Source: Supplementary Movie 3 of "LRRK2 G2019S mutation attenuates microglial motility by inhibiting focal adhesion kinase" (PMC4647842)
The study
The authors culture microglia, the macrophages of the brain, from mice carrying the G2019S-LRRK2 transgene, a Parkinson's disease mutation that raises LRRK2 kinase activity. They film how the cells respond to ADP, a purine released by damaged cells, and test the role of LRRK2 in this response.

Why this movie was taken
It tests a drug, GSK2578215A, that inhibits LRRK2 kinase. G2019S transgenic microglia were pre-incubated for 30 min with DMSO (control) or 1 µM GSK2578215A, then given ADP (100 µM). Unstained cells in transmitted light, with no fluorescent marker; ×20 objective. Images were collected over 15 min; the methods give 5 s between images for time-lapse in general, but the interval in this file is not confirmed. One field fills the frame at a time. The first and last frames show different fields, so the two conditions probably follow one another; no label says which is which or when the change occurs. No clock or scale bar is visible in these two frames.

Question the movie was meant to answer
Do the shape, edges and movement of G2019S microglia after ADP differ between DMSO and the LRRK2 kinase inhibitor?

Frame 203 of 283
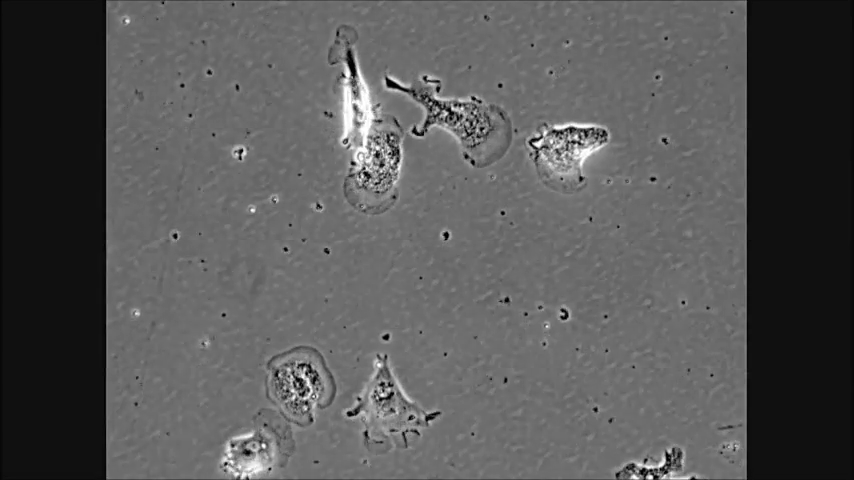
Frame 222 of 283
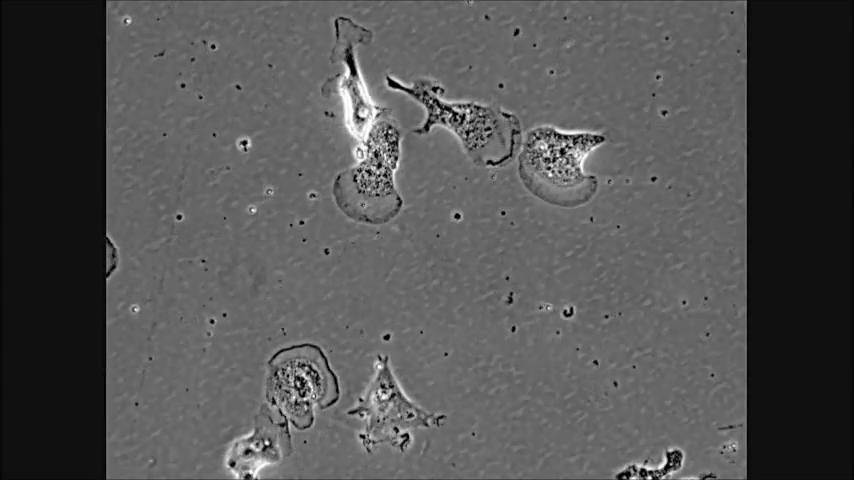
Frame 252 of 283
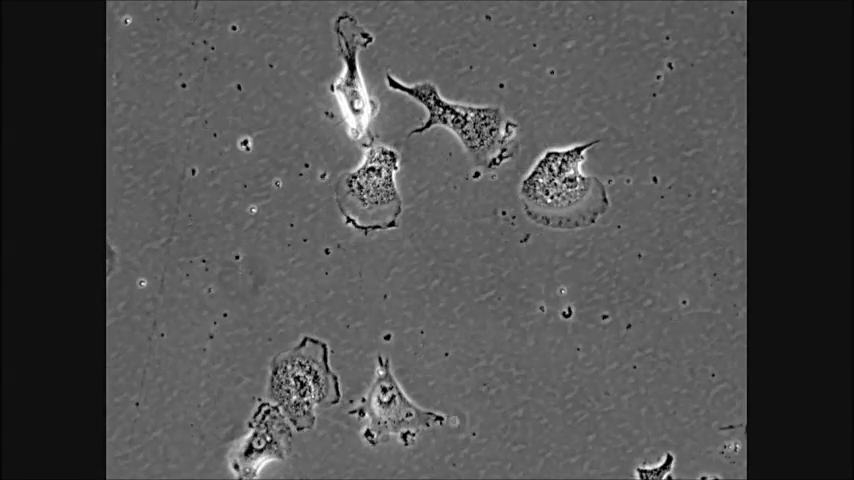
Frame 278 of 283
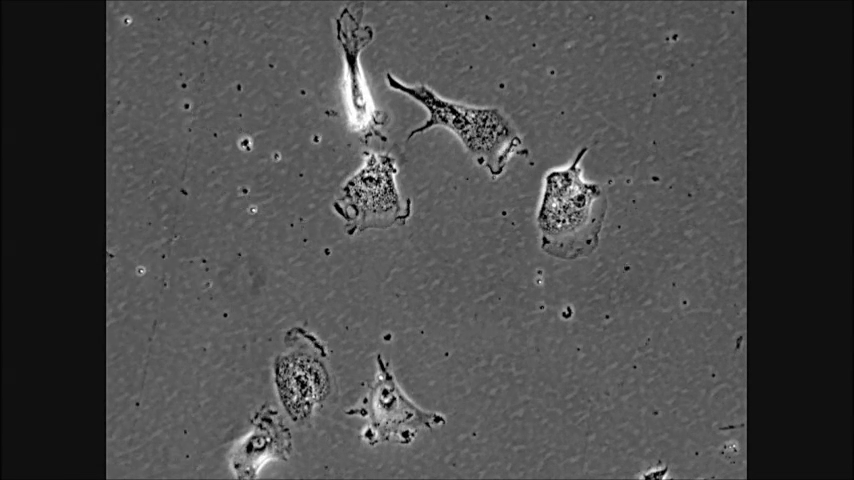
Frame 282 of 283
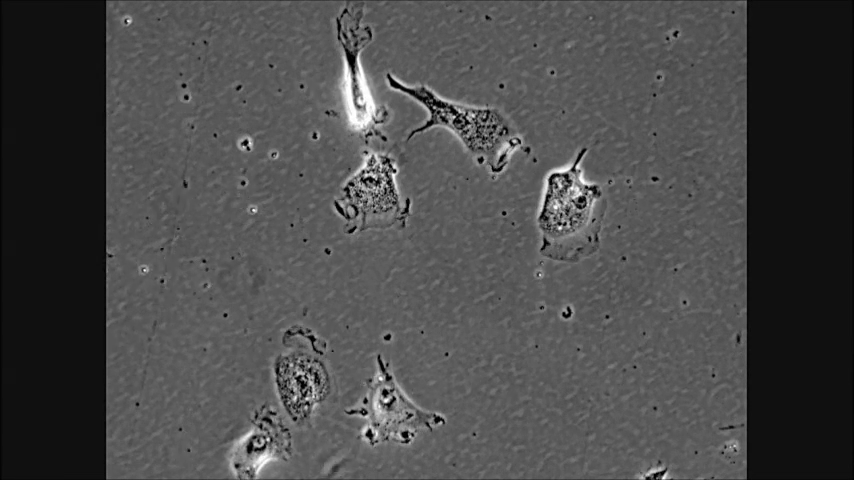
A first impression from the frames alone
The longest-lived fronts of inhibited microglia point away from neighbour contacts. Seen: the polygonal cell's lasting crescent forms opposite its contact with the left-armed cell, and that cell's own fan forms at its far arm tip. The small cell beside the triangular one starts nearly ringed by membrane, but by about 260 keeps only an upper ruffle, on the side away from the round cell. The isolated cell's crescent ends up facing away from the right-armed cell. Known: contact can locally suppress Rac and set polarity in other migrating cells. Inference: with LRRK2 kinase blocked and uniform ADP giving no direction, neighbour contact may be the cue that breaks symmetry. It may also explain part of the difference between fields, because cell arrangement differs. There are few cells, so coincidence is possible.

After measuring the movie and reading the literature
Few microglial fronts turn away after contact
In drug-treated mouse microglia, only some spreading edges end up facing away from neighbouring cells, and a clear turn away after a touch was seen in just 2 of the 8 encounters examined, one of them in cells without the drug.

The reader saw lasting fronts of inhibited microglia pointing away from neighbours. This does not hold as a rule. At frame 270, 4 of 7 scorable cells have fronts more than 150 degrees from the nearest neighbour, but 2 of 7 face theirs (7 and 4 degrees) and one is sideways. The two exceptions, the right-armed and round cells, ruffle against a neighbour to the end and were left out of the reader's case. With all seven, mean cosine is -0.01 at 208 and -0.29 at 270, neither distinguishable from random (p=0.49, 0.14).

One event remains interesting. The isolated cell grows a crescent on its lower side that spreads round toward the right-armed cell. The edges come within a few pixels at about 216-224. Until then its front holds direction (-1 degree, jitter range -20 to 18); afterwards it turns 69 degrees (51 to 85) as the near edge stalls and is lost and the body moves off. Two other crescents followed in the same way varied by only 16 and 21 degrees. The order fits contact inhibition of locomotion. The partner folds and ruffles but does not turn.

Across three movies I examined 8 encounters, chosen by eye. A cell turned away in 2: this one, and one in untreated G2019S cells, where a spreading cell loses the membrane touching its neighbour and keeps a front on the opposite side. None turned in 2 non-Tg encounters or 3 with the inhibitor GW5074, where lamellae stayed abutted or grew against each other, nor in the small and round pair here, where the small cell loses contact-side and free edges alike. Contact is therefore not a general cue in these cells, and there is no sign that LRRK2 inhibition creates it. The DMSO field had no lasting fronts to compare.

Contact is also not needed to start polarity. Fronts begin at about 189-194, before new contacts, and several match ends already broad or ruffling at 167.

The paper prints these cells in Fig. 8c but measures only protrusion and retraction; I found nothing on contact or front direction. Contact repulsion is well known in other motile cells, with FAK required in neural crest, and has been suggested for microglial processes.

Seen: a mixture of directions and two turns after contact. Inferred: blocked edges plus prior shape explain most of it. Untested: whether touch causes the turn, and any role of LRRK2 or FAK.

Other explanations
1. Contact inhibition of locomotion as the cue that sets polarity (the reader's idea): 0.15 as a rule for the field; 0.45 for the isolated cell alone. For: near-touch, stall, loss of near edge, turn; one similar sequence in untreated G2019S. Against: 2 of 8 encounters only; right-armed and round cells keep ruffling at the contact; fronts precede contact.
2. General ruffling and retraction some minutes after ADP: 0.35 as contributor. For: the polygonal cell folds at its free front at about 242-266 and the small cell loses free margins at about 250-262. Against: does not set the direction of the isolated cell's turn.
3. Spontaneous turning with chance timing: 0.35 for the isolated cell. Against: two other crescents hold direction within 16 and 21 degrees, but two comparators cannot exclude it.
4. Flow or drift: 0.05. Fronts point in several directions; drift 2 px or less.
5. LRRK2 inhibition revealing contact sensitivity: 0.05. Against: one turn is in untreated G2019S cells, and 0 of 3 encounters with the second inhibitor show one. The DMSO field has no comparable lasting fronts, so a direct test cannot be made.

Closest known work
Nearest: PMC12157663 (opened in passages; preprint): microglial processes in mixed glia mostly touch briefly, suggesting contact-dependent repulsion, prolonged by recombinant CD72. Left as new: a lamellipodial crescent turning after a near-touch in ADP-stimulated cultured microglia, 1 inhibitor-treated and 1 untreated G2019S case, cause untested.
PMC5988567 (opened in passages): colliding neural crest cells collapse contact protrusions, repolarise and separate, needing N-cadherin/Src/FAK. Similar order of events; different cell type, no LRRK2.
PMC4761371 (opened in passages): review; contact inhibition in haemocytes and others, including paralysed ruffling at the leading edge.
PMC4398973 (abstract only): haemocyte repulsion in Drosophila.
PMC7397110 (abstract only): LRRK2 and adhesion, polarisation and chemotaxis genes in macrophages.
No paper linking LRRK2 to contact inhibition in microglia appeared in eight searches.

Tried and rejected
Automatic texture segmentation merged neighbours and lost thin lamellae; hand points with jitter were used. Drift rejected. DMSO fronts were too short or split to score.
Results against the reading: all-cell angles not different from random; non-Tg angles 90, 93, 125 (77 late), 95, 57, 157, mean cosine -0.18 or -0.04; non-Tg lamellae abut for about 50 frames without withdrawing and another grows against a round cell; GW5074 lamellae stay abutted about 100 frames, one cell grows into the notch of its neighbour, and one front is dented where it meets another cell but keeps its membrane there; the isolated cell's turn shrank from about 100 to 69 degrees when measured absolutely. The inhibitor-specific reading was dropped.

